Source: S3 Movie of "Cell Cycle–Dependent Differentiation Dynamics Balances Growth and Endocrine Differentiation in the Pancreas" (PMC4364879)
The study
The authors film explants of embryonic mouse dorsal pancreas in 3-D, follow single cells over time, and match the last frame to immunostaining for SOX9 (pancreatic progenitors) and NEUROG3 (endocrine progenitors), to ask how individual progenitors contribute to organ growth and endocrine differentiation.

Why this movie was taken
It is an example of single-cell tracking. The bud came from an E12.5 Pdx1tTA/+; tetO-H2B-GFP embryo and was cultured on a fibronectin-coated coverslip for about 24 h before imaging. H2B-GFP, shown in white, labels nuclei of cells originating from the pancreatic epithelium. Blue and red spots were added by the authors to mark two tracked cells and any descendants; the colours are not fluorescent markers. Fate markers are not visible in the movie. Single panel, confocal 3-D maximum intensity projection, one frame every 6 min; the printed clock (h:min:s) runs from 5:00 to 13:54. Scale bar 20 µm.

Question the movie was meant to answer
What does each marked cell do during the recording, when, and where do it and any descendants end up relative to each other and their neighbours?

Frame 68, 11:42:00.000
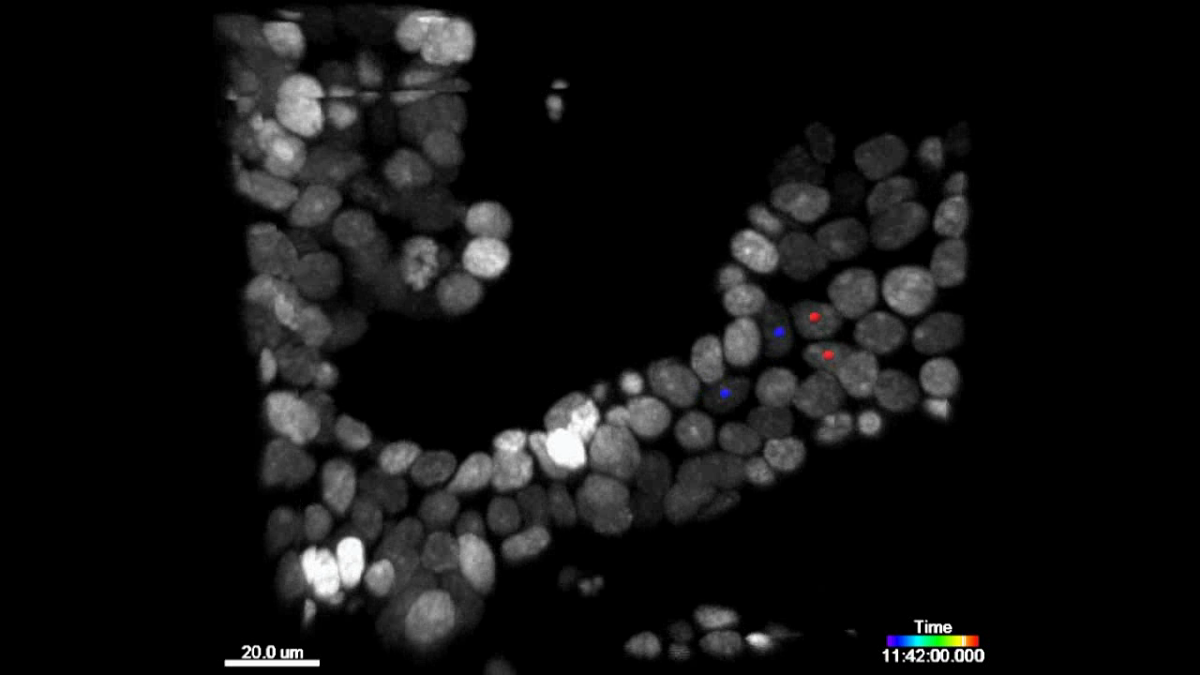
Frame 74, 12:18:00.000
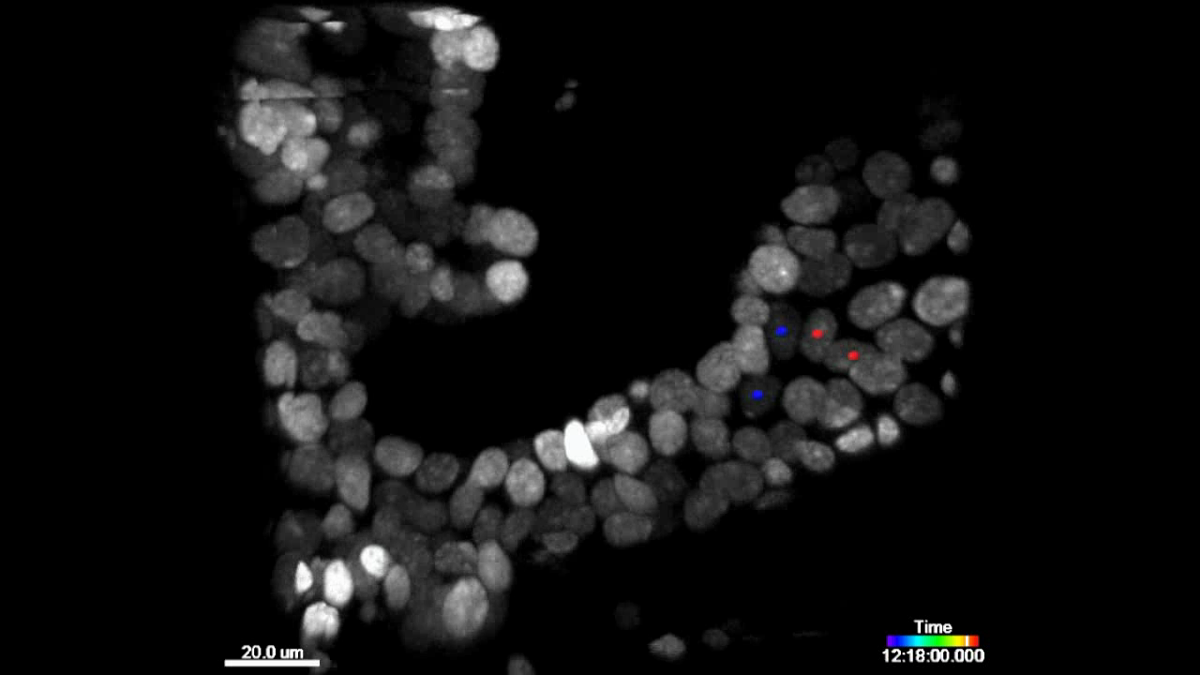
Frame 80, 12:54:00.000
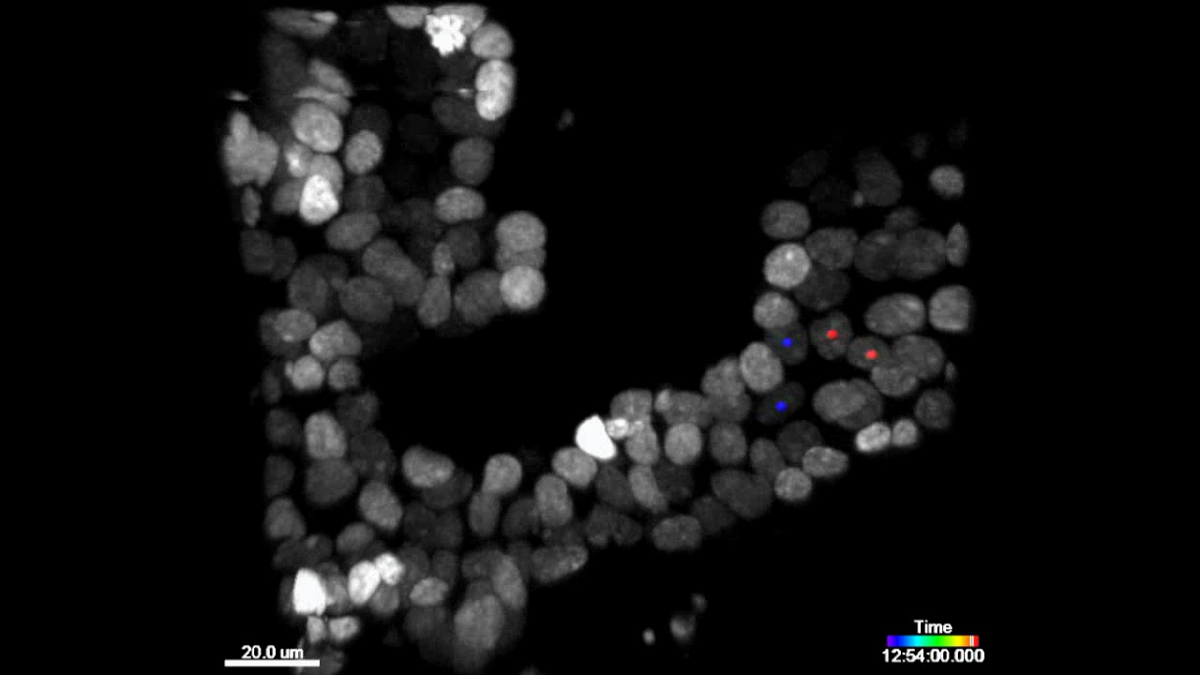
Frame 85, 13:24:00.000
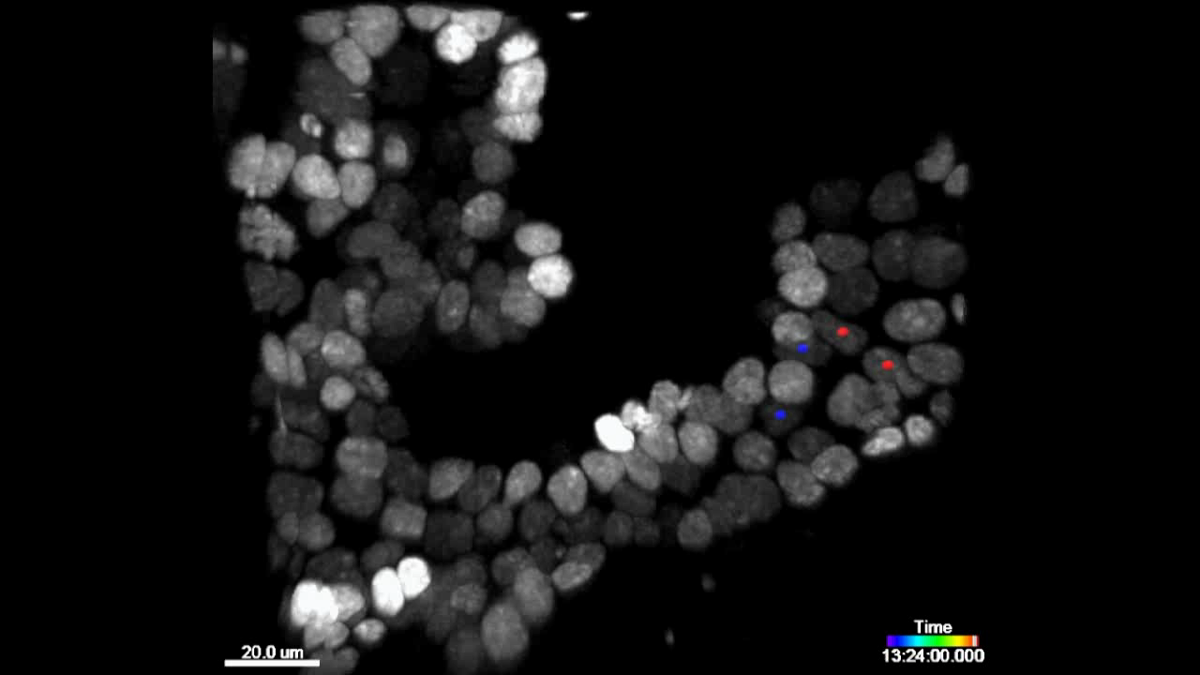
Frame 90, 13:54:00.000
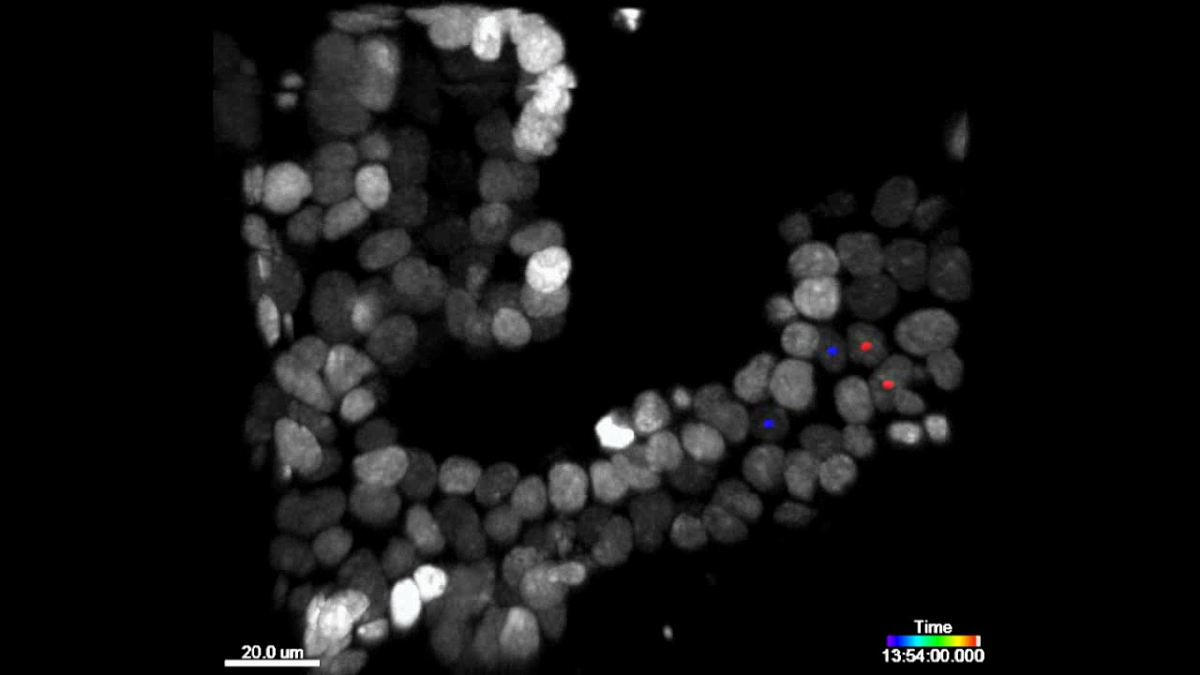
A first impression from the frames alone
Mixed-lineage pairs shift past each other, then shift back, turning both sister axes together. From 11:42 to 12:54 the two daughters farther from the stalk's lower face (one from each lineage) move only a few micrometres in the drift direction. The two on the other side (again one of each) move roughly 10 µm. From 12:54 to 13:54 the difference reverses: the first two move about 7-10 µm, while one of the others barely moves and its partner slips back. Both sister axes swing the same way, by very roughly 35-45 degrees, and then return towards their starting angles. The notes describe single laggards and local exchanges. A reversible shear between two mixed-lineage rows accounts for several of those changes with one motion, because neighbours from different lineages move together more than sisters do. Inference: oscillating tissue shear, a contracting layer, or tilting of the lobe in depth. Lines joining cells of different lineage turn much less, so simple flat rotation fits poorly.

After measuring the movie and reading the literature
Two sister pairs swing, then swing back
In one growing mouse pancreas explant, two neighbouring pairs of sister nuclei turned about 35-45 degrees the same way and then turned back; the first turn went with a slide shared by the surrounding cells, but the return could not be shown beyond the marked cells.

What cannot be tested comes first: this is one episode in a projection without depth or membranes, so no mechanism is shown, and the test for a tissue-wide return came out negative.

Two sister pairs lie where a narrow stalk joins a lobe. From 11:42 to 12:54 the two lower daughters, one per lineage, travel 9-12 um while the upper two travel 3-5 um. In the next hour the upper two travel 8-10 um and the lower blue one slips back. Both sister axes turn, +43 and +36 degrees, then -33 and -36. Stage jitter is present but common to all cells.

Parts of the description fail. One of the two mixed-lineage lines swings 42 degrees the opposite way. The red axis peaks about 24 minutes before the blue, and the two upper cells turn back at different times. The lower red daughter drops 6.5 um instead of standing still.

Do surrounding cells share the motion? Optical flow, checked against the authors' spots, says yes for the first hour: with independently placed seeds, 11 of 11 lower nuclei within 30 um outrun the median upper one, by 3.4 um on average. For the second hour it does not show a return: -1.2 um, p=0.18, and smaller farther out. The method reads -4.9 of the -8.5 um return in the marked cells, so one of that size would have appeared, though a weak return of 1-3 um is not excluded and the trend is in that direction. Neighbourhood rotation or affine strain explains at most 14 of about 40 degrees, which disfavours rigid turning or uniform tilt. The red and blue axes show no positive coupling in the two hours before.

My preferred reading is a one-way slide followed by local re-packing. A bright nucleus comes to lie between the blue sisters and stays, and a lower-row neighbour divides, its daughters separated by 13:42. Their causal role is inference; the blue daughter was already retreating before the mitotic figure appeared.

Three other marked sister pairs show no such swing, but they are mostly wider apart and none has a marked neighbouring pair.

The paper reports that cells are highly dynamic, and its figures skip this interval except for the last frame. Rearrangement in pancreas explants is published, as are neighbour exchanges around dividing cells. What is left as new is a small measured slide and an unexplained return, once.

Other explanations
1. Reversible shear between two tissue rows (first reader), about 20%. FOR: forward slide in 11/11 lower neighbours; weak negative trend later; red-blue turn correlation 0.67-0.75 at 3- and 6-frame lags, f68-90. AGAINST: return not significant at any radius; red-blue coupling absent at f48-68 (r=-0.03, -0.32); R1 and B1 turn back 36-54 min apart. 'Oscillating' has 1 swing, so no period was measured.

2. Rigid rotation, drift or uniform tilt, about 5%. Neighbour fits give rigid rotation +2 to +9 deg then about 0; affine fits, which absorb uniform foreshortening, predict -2 to +14 then -5 to +3 deg, against 36-43 then -33 to -36 seen.

3. Depth motion or projection overlap of single nuclei, about 10-15%. FOR: overlapping nuclei at f75-84; red sisters only 7-10 um apart. AGAINST: blue sisters, 14-21 um apart, turn as much with little shortening. Nuclear migration is untested.

4. Coincidence of independent motions in a window chosen by eye, about 5% as the only cause.

5. Spot misplacement, under 2%. Spots sit on nuclei; flow on spot-removed images gives red +40/-30 deg but only +16/-13 for blue.

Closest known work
Nearest: PMC11805742 (Darrigrand 2024; passages read). Same: live embryonic mouse pancreas explants, cell rearrangement during branching, neighbour exchange framed as tissue fluidity, repeated contact and retraction of ductal protrusions. Left as new: only a measured one-hour differential slide across a stalk with two sister axes turning together, and their unexplained return, n=1.

Others:
- PMC4364879 (source; passages read): same cells and general motility; no relative motion over time.
- PMC12324399 (passages read): daughter reinsertion after mitosis accompanied by basal neighbour exchange in about 73% of 33 divisions; intestinal organoids. Supports plausibility of re-packing near a division, but says exchange follows reinsertion, whereas B2 here moves back earlier.
- PMC8115695 (passages read): back-and-forth collective motion in human mammary organoid branches.
- PMC6235569 (passages read): imposed shear then damped collective oscillation in an epithelium.
- PMC7538155 (abstract opening only, not opened): crowding-driven nuclear motion in zebrafish retina.

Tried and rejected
- LoG detection plus linear assignment: only 7 local nuclei survived f68-90, labels off-centre.
- TV-L1 flow on spot-removed images: median step error 2.0-3.3 px against author spots; cumulative error mostly under 12 px, up to 21 px (4.5 um) for B1. It under-reads: 4.8 of 7.9 and -4.9 of -8.5 um for the marked cells.
- Untracked-pair swings, 0 of 37 reaching 25 deg both ways: not used as evidence of uniqueness, since flow recovers only +16/-13 of the blue pair's +36/-36.
- Mitosis as the initiator: rejected on timing.
- Not runnable: 3-D tracks, tilt removal in depth, membrane label, myosin inhibition.
- Two literature searches gave nothing close.

